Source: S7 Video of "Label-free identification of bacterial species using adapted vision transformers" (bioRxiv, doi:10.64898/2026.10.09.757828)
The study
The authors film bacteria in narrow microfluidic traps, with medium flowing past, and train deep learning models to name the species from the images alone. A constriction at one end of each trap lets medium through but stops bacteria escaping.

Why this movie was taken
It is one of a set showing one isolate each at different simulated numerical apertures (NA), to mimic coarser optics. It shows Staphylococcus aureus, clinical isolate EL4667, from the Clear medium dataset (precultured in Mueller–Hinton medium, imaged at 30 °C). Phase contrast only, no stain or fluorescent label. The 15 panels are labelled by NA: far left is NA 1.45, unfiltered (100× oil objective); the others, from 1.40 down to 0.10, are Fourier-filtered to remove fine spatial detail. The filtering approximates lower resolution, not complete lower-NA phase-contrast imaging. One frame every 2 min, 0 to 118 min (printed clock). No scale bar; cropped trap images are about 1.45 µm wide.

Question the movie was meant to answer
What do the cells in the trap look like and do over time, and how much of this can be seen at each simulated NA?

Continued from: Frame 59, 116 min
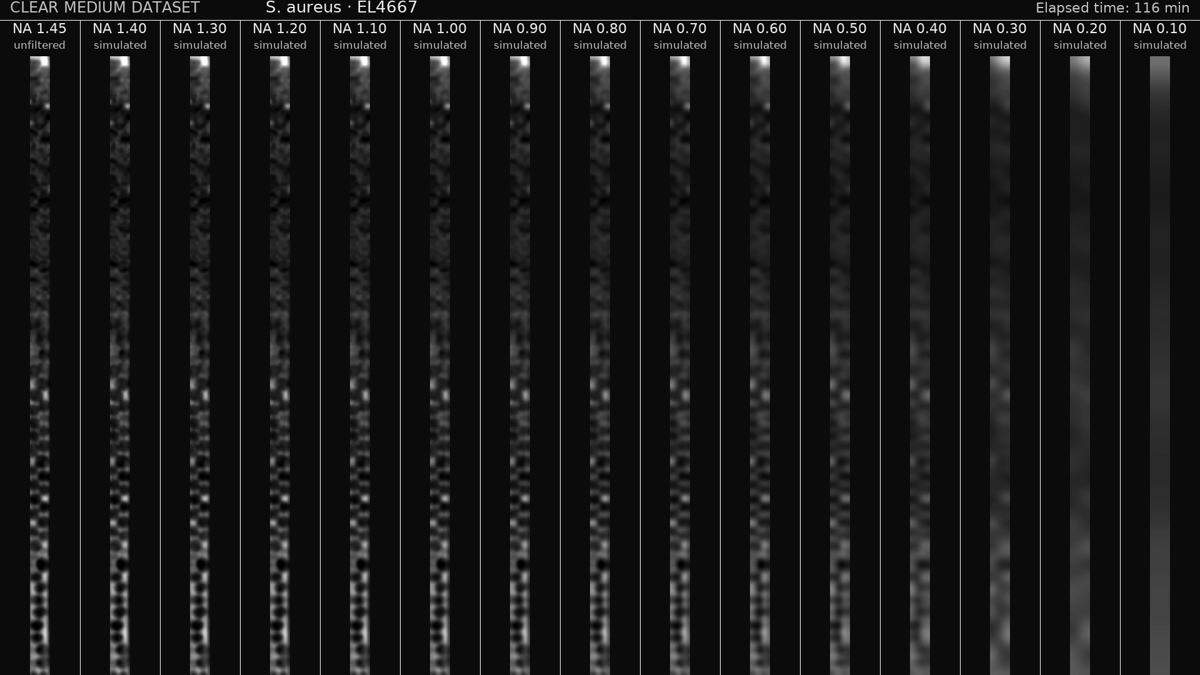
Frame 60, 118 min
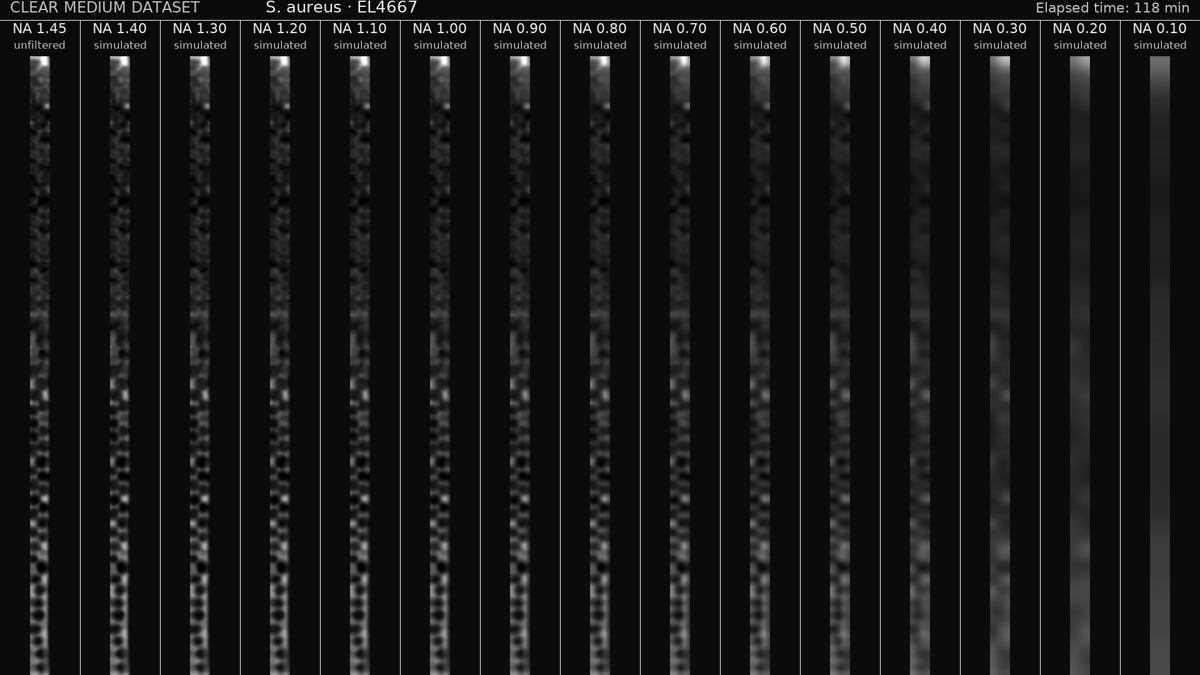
The *S. aureus* column ends the movie still under load: mid-column cocci hold their positions while cells on either side make small local adjustments. Two dark cocci and the bright gaps near mid-column stay put, whereas the dark coccus in the outer third shifts outward by up to a quarter of a cell and loses contrast as a smaller neighbour becomes distinct beside it. The pair has probably shifted in depth. A separating daughter is possible, but no septum links them.

At the crowded zone's outer edge, cells along one wall lose their boundaries and form a smooth patch, probably through overlap.

Over 118 min, continued growth best explains the early lengthening, intermittent slips and deepening crowding. Several divisions are likely at 30 °C, yet none was securely followed even at NA 1.45. Cell arrangement remains readable to about NA 0.50–0.40; NA 0.10 preserves only broad density, and this last step is invisible there.

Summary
*Staphylococcus aureus* grows here as a column of cocci, held at one end by a constriction that lets medium pass. Wall growth and septal division should add volume, which can leave only through the open end. At 0 min the cells fill about four-fifths of the view. Their front advances in bursts and leaves the view by 18 min, the clearest sign of growth. The outer cells slide about three cell widths and fall into a zigzag (20–30 min), and the inner third becomes a dark mosaic of small, poorly bounded bodies from about 30 min. The outer cocci then surge outward by about eight cell widths (42–52 min), drawing into nearly single file, and slip again at 60–64 min. After that outward sliding almost ends, while the inner part keeps darkening. At 76–80 min a large coccus beside the crowded zone vanishes from the plane, the file's inner part slips back toward the constriction by just over one cell, and the file breaks into a zigzag. A small outward slip follows at 108–110 min. The crowded zone retreats once, by about 80 min, but by 118 min covers roughly the inner half. Growth probably builds pressure faster than wall friction lets cells escape, so they overlap in depth.

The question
The movie answers this partly. At high NA the *S. aureus* cells are round, single or staggered (0 and 20 min), then crowded inside and ordered outside (68 min). Their advance, slips and repacking can be seen, but no division can be followed securely, even at NA 1.45. The mosaic's fine units merge by about NA 0.60–0.50, and single cocci by about 0.50–0.40. NA 0.10 keeps only the early front (0 min) and, later, the dense zone (faint at 36 min, clear from 52 min). These limits are largely judged by eye for one isolate. Without another species, this movie alone cannot show which features identify *S. aureus*.

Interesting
1. The column moves in bursts (0–2, 6–8, 14–16, 20–26, 42–46, 60–64 and 108–110 min), and the early ones start at different places. Growth may load a jammed column until one spot yields; confined microbes do build growth-induced pressure [PMC11809470]. I am fairly sure of the bursts, less of the cause; flow pulses are an alternative, and the inward slip at 76–78 min shows that not every step is an outward push. Test: track beads in the flow, vary wall friction, and add a growth inhibitor.

2. The mosaic begins deep in the trap and spreads outward (from 30 min), with the inner third dimming to about a third of its starting brightness. Companion traps of *E. faecalis* and *Enterobacter cloacae* show no such darkening of already packed cells, so fading illumination is unlikely. It could be cells stacking in depth, perhaps lifting a flexible roof, or septation into smaller daughters. Stacking seems likelier, with moderate confidence. Test: confocal stacks with a membrane dye, measuring trap height and cell volume.

3. The outer cocci switch from zigzag to file and back (42–50, then 76–82 min). The switching is clear; whether confinement also biases division planes here is a guess, though in tapered channels most *S. aureus* division rings lay across the channel [PMC13170230]. Test: image fluorescent FtsZ or pulse-labelled wall in traps of different width, comparing successive septum angles.

